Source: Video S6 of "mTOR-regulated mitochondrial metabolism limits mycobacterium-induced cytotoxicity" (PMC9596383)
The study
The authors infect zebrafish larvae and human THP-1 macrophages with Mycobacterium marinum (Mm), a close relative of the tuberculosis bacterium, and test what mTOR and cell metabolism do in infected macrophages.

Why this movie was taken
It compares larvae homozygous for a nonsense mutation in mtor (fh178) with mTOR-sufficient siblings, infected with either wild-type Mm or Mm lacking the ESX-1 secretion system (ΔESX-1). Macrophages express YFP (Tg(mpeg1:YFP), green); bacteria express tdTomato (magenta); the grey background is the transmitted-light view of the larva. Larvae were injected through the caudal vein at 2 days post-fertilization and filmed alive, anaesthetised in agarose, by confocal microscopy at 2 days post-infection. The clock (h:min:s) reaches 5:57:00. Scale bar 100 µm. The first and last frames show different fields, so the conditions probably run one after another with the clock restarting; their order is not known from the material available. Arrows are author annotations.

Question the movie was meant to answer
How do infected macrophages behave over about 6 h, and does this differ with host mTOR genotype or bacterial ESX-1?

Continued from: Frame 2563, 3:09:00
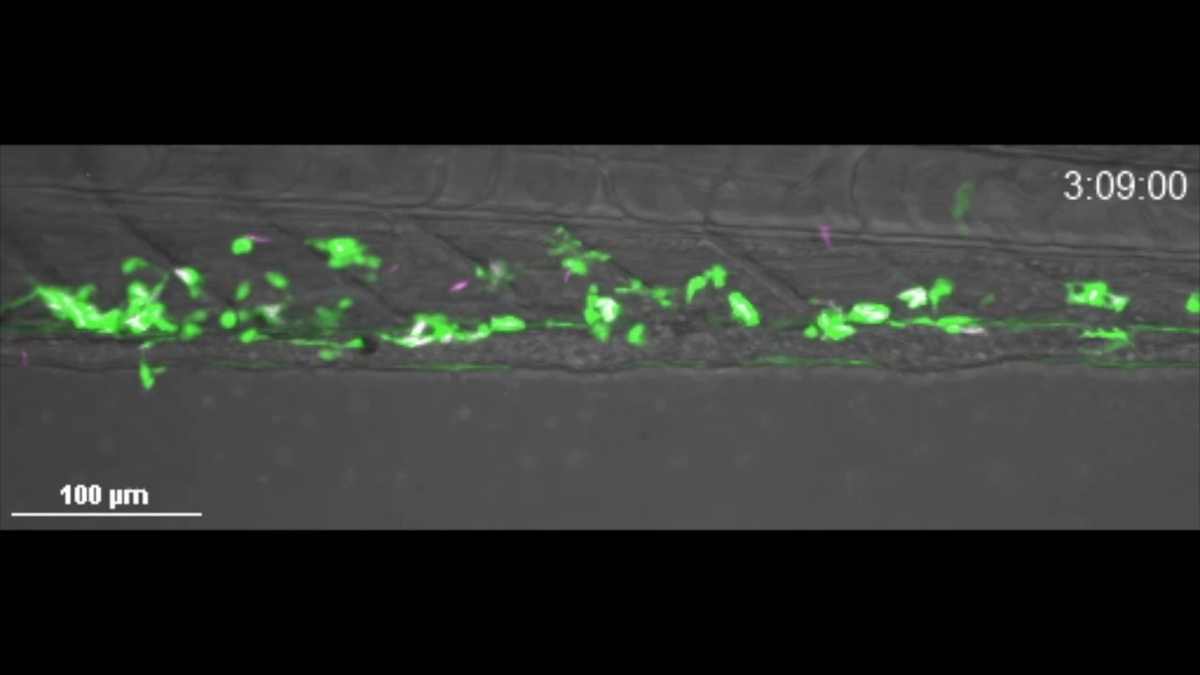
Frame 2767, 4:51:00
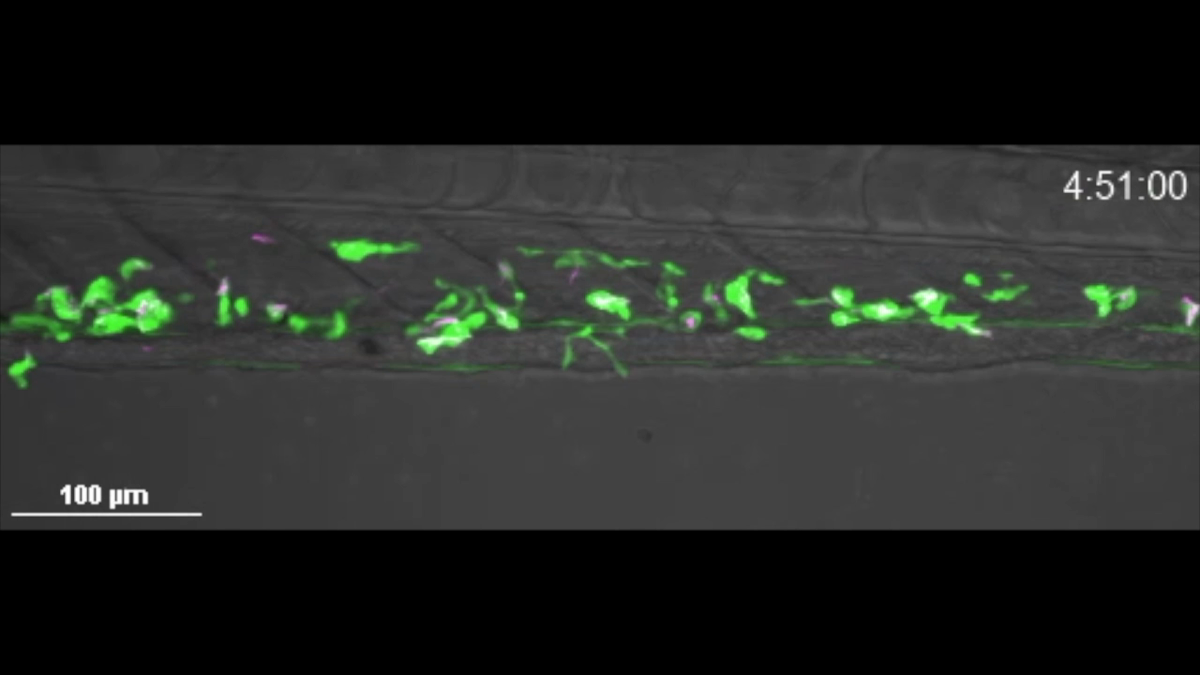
Without mTOR, a macrophage carrying ΔESX-1 bacteria may now have died, and neighbours retrieve its bacteria. At the authors' arrow, a small infected cell above the vein holds tdTomato under YFP to 3:54, but by 3:57 the bacteria lie bare between bright macrophages. Loss within about three minutes fits lysis, though expulsion or handing over of the bacteria is possible. The macrophages on either side close in from 4:00. By 4:12 the bacteria sit inside a rounded YFP-positive body, and from 4:15 a small round macrophage carries them beside the vein to 4:51. That is strong evidence of re-uptake. In other work on mTOR-sufficient larvae, dying infected macrophages were engulfed within 6–24 minutes of caspase activation [PMC12893048]. My earlier inference that host loss depends on ESX-1 is weakened: its absence may make death rarer without preventing it.

The isolated streak gripped and dropped at 1:51–1:57 is collected this time. A macrophage reaches it at 3:45, the bacteria are drawn along a YFP process, and by 4:06 they lie at the top of a host beside the vein. The streak over the muscle loses its neighbour by 3:27 and stays bare. The crowded group at the near end opens into several curved bodies but keeps strong YFP around most bacteria, and other macrophages still stretch through the fin, so host loss remains local.

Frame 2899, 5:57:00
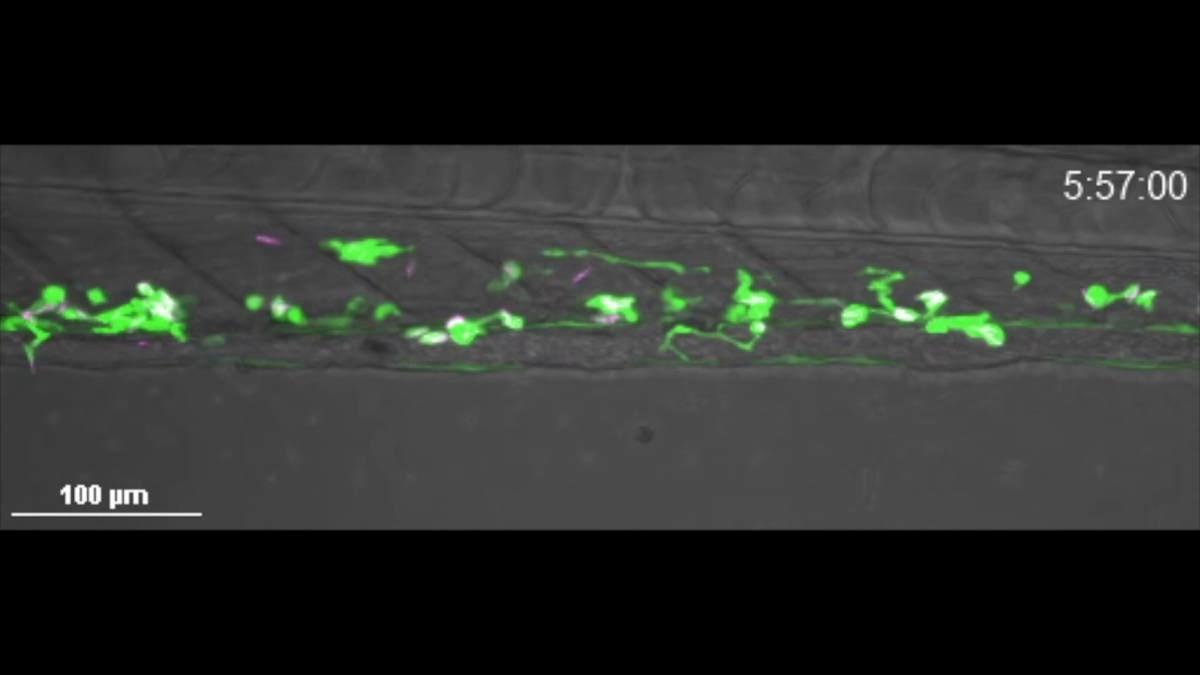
Without mTOR, macrophages close the six hours still covering most ΔESX-1 bacteria. The small round macrophage that took up the exposed bacteria at the suspected death site carries them away along the vein by about 5:06, so they remain in a mobile host. The bright macrophage that rounds up at the site by 5:06 is an infected neighbour that was already there. Along the vein further on, a bacterial tip protruding from its host until 5:33 lies under a broad YFP-positive body by 5:39. The near group packs tightly, although a branched tdTomato strand beside it gains only partial cover.

Patrol also persists, with a looped process about 50 µm long near the fin base. The streak collected around 4:00 stays with its host beside the vein to the end. Other streaks, over the muscle and above the vein, remain bare.

Across these four larvae, repeated host loss with bacteria left uncovered is clearest where mTOR is absent and ESX-1 present, suggesting the two act together: mTOR probably helps hosts withstand ESX-1-dependent damage. With ESX-1 absent, the one suspected death was followed by re-uptake within about 15 minutes, so plentiful neighbours may matter as well. One larva per condition cannot prove this.

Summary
Macrophages engulf *M. marinum*, and each focus persists or breaks down according to how long hosts survive and how quickly neighbours replace them. In the mTOR-sufficient larva with wild-type Mm, foci remodelled for six hours: one rounded into a ball by about 2 h, then reopened with macrophages radiating around it by 5:57. Most bacteria stayed under mpeg1:YFP-positive cover.

In the mTOR-deficient larva with wild-type Mm, the main focus had patchy cover at the start. Newcomers wrapped one exposed patch by about 1:30, yet three hosts in turn lost their YFP at about 1:00, 2:30 and 3:50, the last within 12 minutes, leaving at least some of their tdTomato bacteria exposed. Cover fell most between 4:00 and 5:00 and partly returned; a compact focus nearby kept its cover.

ΔESX-1 bacteria stayed mostly within bright, mobile macrophages. With mTOR, no host clearly died. Without it, one host probably died at 3:54–3:57, but a neighbour held its bacteria by 4:12 and carried them away along the vein by about 5:06. Macrophages crawled and extended processes in all four larvae.

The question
Partly answered. Infected macrophages reshape, meet neighbours and exchange cover over six hours in every condition. Repeated host loss is clearest with mTOR absent and ESX-1 present (1:00–3:57): about three quarters of tdTomato area overlaps YFP there, against roughly 94–98% in the other three larvae. Much of that gap exists at 0:00, so it mostly reflects events before filming. This pattern suggests that mTOR helps hosts withstand ESX-1-dependent damage, in line with other work in which mTOR-deficient macrophages die faster in an ESX-1-dependent way and more often go unengulfed [PMC12893048]. Death is not exclusive to that condition: one suspected death occurs here without ESX-1. One larva per condition, about twice the bacterial area in the mTOR-deficient wild-type Mm larva, and no death marker prevent proof. The movie cannot show whether metabolism is the cause.

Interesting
1. Exposed bacteria can regain macrophage cover within about 15 minutes, as at the ΔESX-1 site in the mTOR-deficient larva (3:57–4:12). Neighbours may engulf dying hosts or freed bacteria, masking deaths in still images. High confidence in renewed cover, moderate in re-uptake. Photoconverting single hosts and adding a death dye would show whose cell encloses the bacteria.

2. Contact alone does not decide uptake. Without mTOR, a ΔESX-1 streak was gripped and dropped at 1:51–1:57, then collected at 3:45–4:06, while another over the muscle stayed bare despite repeated contact. With mTOR, a macrophage crawled off a bacterial speck and left it bare by 0:21. Depth, poor recognition or the state of the macrophage could explain this. Confident in the contacts, unsure why. Three-dimensional imaging with neutrophil and membrane markers would test it.

3. Within the mTOR-deficient larva with wild-type Mm, the main focus loses hosts while the compact focus largely keeps its cover. Local bacterial load or macrophage supply may set survival. Moderate confidence in the difference, low in the cause. Tracking load, arrivals and death per focus across many larvae, with local macrophage ablation, would test it.

